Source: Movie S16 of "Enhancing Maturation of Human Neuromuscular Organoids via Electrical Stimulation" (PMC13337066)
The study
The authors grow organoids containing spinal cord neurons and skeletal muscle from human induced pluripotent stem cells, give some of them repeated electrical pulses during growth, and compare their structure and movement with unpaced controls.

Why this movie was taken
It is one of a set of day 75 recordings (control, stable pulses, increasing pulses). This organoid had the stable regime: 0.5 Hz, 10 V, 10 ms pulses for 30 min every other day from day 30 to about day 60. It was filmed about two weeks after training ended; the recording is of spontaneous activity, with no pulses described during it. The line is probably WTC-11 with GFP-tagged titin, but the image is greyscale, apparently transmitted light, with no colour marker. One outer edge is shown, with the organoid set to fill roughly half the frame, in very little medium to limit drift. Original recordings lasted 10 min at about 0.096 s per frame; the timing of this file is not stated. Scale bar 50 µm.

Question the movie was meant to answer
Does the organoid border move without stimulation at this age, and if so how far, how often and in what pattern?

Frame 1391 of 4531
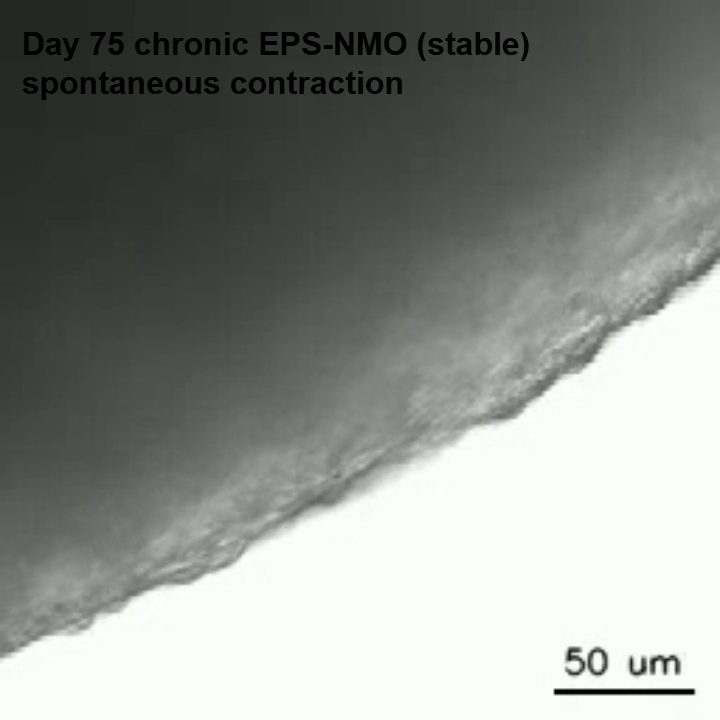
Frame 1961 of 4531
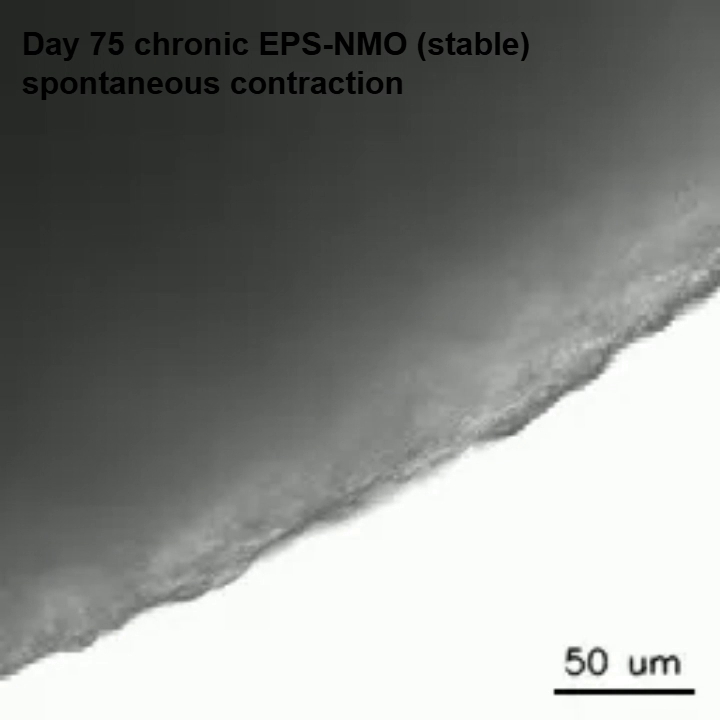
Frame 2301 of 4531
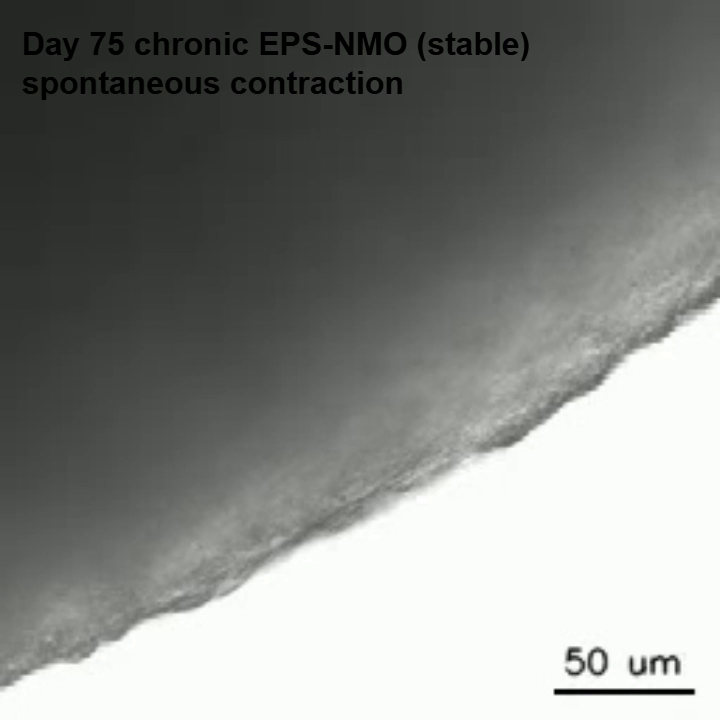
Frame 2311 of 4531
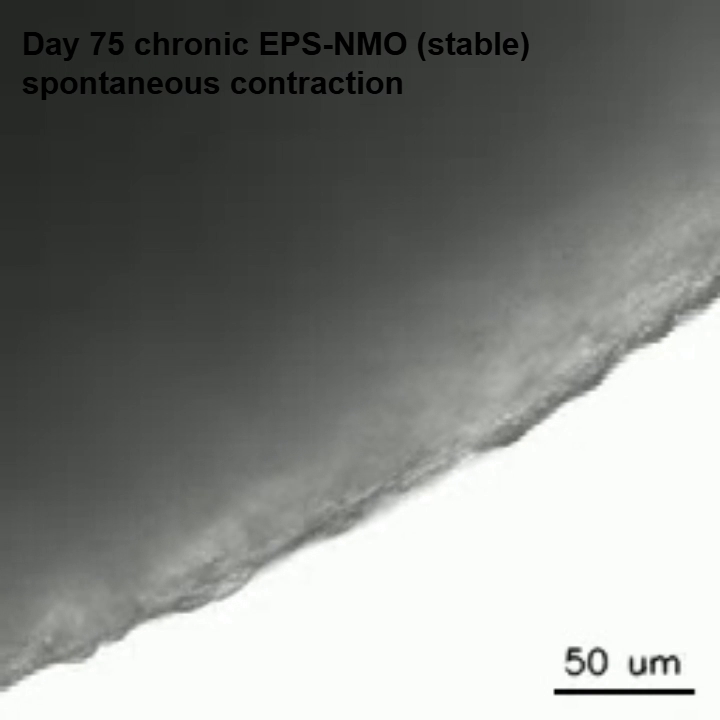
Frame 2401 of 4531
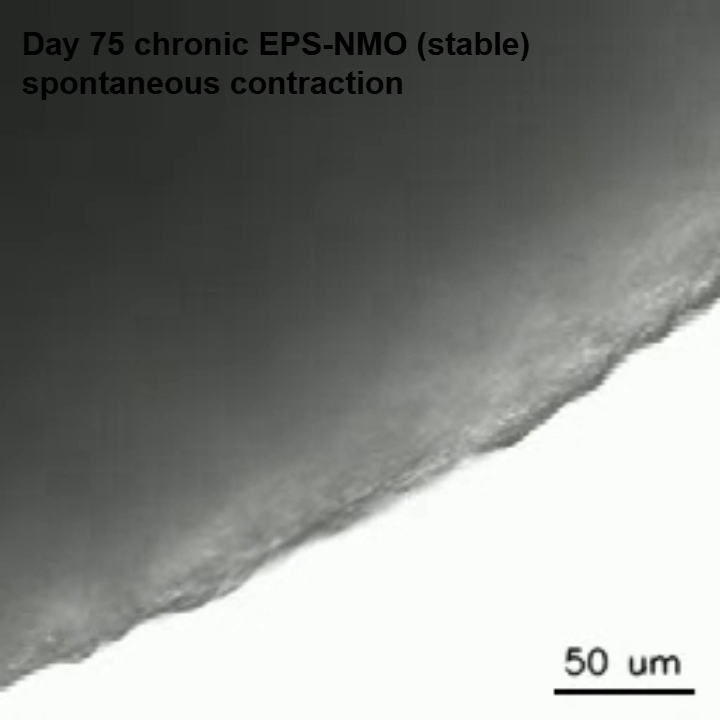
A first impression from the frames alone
Clustered contractions return at a nearly fixed interval of about 86-92 s without stimulation. The four clear trains start near frames 1357, 2317, 3217 and 4109, which are 960, 900 and 892 frames apart (about 92, 86 and 86 s at 0.096 s per frame). Between them the edge mostly drifts smoothly. The trains last about 10-20 s and differ in form, yet the gaps vary by less than about 10%. Independent twitching of many immature fibres would not be expected to group and recur this evenly. A slow fire-and-recover cycle in a spinal network is one explanation; slow recovery of muscle excitability is another. The interval is far longer than the 2 s pulse period used in training, so it is not a simple replay of pacing. Three gaps cannot prove a rhythm.

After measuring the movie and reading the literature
Organoid twitches in bouts; steady rhythm not shown
One lab-grown human nerve–muscle tissue moved in four bouts whose starts were almost evenly spaced (three gaps), but a solitary twitch fell between them, no bout came when one was due early on, and none of five other organoids kept a similar beat, so a clock-like rhythm is not established.

This organoid moves in bouts. Border tracking and an independent flow measure both find the four reported trains, at frames 1361-1561, 2313-2441, 3217-3329 and 4113-4297. Their starts are 952, 904 and 896 frames apart. The border retracts and returns by up to about 4 um, unequally along its length in the first two trains, while the texture blurs. This fits contraction better than a shifted dish. Image-difference peaks every 90-96 frames are a keyframe artefact and do not explain the trains.

A fixed rhythm is not shown. It rests on three gaps. A whole-border twitch at 2681-2721 is almost as large as the third train (2.0 against 2.2 pixels), and another movement occurs near 129. No bout occurs near 409-465, where one would be due. Choosing events by height gives 4% interval variation at one threshold and about 40% either side. Choosing them by duration of at least 100 frames is steadier: the same four bouts and 4% at thresholds of 0.5-1.0 pixel, but 19% at 0.4, and the third bout is lost at 1.25. Random placement gives such even gaps in 0.09-1.8% of trials, before allowing for the after-the-fact choice.

None of five other organoids repeats the interval. Variation is 38% in the day 75 control and 55% in the KOLF organoid; the increasing-paced one depends on how events are merged, and two are not testable. Long quiet gaps also occur without pacing, so they are not evidence of training.

The interval in seconds is uncertain: 86-91 s if the file is an excerpt, 118-126 s if it was resampled.

Recovery between events is the best reading for this organoid, with modest confidence. Larger events follow longer quiet times in all five gaps here (rank correlation 1.00; 0.75 with seven gaps at a lower threshold). The same test is reversed in the KOLF organoid (-0.67 to -0.78), reversed at a low threshold in the control, and absent in the increasing-paced one. So no general rule is claimed. Episodes limited by post-episode depression are known in chick spinal cord. Nerve against muscle origin is untested.

The source paper reports stronger contraction and describes day 75 traces in Fig. S9a, but its movement measures ignore timing between bouts. I could not view that figure. The decisive test is hour-long recording of several organoids, with and without curare and glutamate blockers, using a bout definition fixed beforehand.

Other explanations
1. Irregular bouts that happened to fall evenly, about 32%. For: one comparable twitch between bouts, empty slot before 1361, no match in 5 other movies, recovery rule not general, pattern picked afterwards. Against: chance 0.09-1.8% in this movie; duration criterion finds the four bouts over thresholds 0.5-1.0 px.
2. True slow oscillator, about 10%. For: gaps 952/904/896; the 2705 twitch did not visibly shift the next train (n=1). Against: nothing due at 409-465, 0 of 5 repeats.
3. Muscle excitability recovery rather than a spinal network: a version of the best explanation, not separable. Pulses contract muscle under curare, which says nothing about spontaneous bouts.
4. Stage, dish or focus disturbance, about 5%. For: about 140 px drift, transient blur. Against: unequal segment motion within events, e.g. 1.2 to 12 px at 1377 and -3.8 to +4.1 px at 2337. At 2705, 4113 and 4201 motion is nearly uniform, so those alone could not exclude a shift.
5. Video keyframes every ~90-96 frames: excluded for the trains, which appear in border position and are far larger.
6. Replay of 2 s training pulses: gaps are over 40 times longer; coarse sampling cannot test 2 s timing well. Remaining about 3% for rivals 5-6 and others.

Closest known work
Nearest, PMC2857860 (opened at passages): isolated chick spinal cord makes spontaneous multi-burst episodes about every 6 min (E8) or 10 min (E10), attributed to recurrent excitation and post-episode depression. Same: multi-burst bouts with long quiet gaps. Differs: chick, electrical, pharmacology done. Left as new: only that one human organoid's edge shows four such bouts at near-equal 1.4-2.1 min gaps.
PMC7190368 (opened at passages): rat spinal cord-muscle construct; baseline contractions variable, patterned under glutamate, nearly stopped by glutamate blockers. Differs: no minute-scale bouts described in the passages read.
PMC7198714 (opened at passages): rodent spinal slice cultures with spontaneous network bursts needing glutamatergic transmission; no muscle.
PMC8346474 and PMC10730704, opened at passages: human neuromuscular cultures, spontaneous contraction blocked by curare; no fixed interval in the passages read.
PMC13337066 (source, opened).

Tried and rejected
Raw frame differences: rejected, ~90-96-frame keyframe peaks. Edge tracker on other movies: failed on drifting or low-contrast borders (S17, S13), replaced by flow, which recovers the giant contractions of S19 and S15 as positive controls. My first draft said size follows no recovery rule; a check shows it does in S16 and not in S19, S15 or S17, so this was corrected. A single-cause recovery rule for all organoids: rejected. Height-only event definition: unstable. Repeated frames: none in the sampled series; dropped frames cannot be excluded. File timing unresolved. Figures could not be opened.

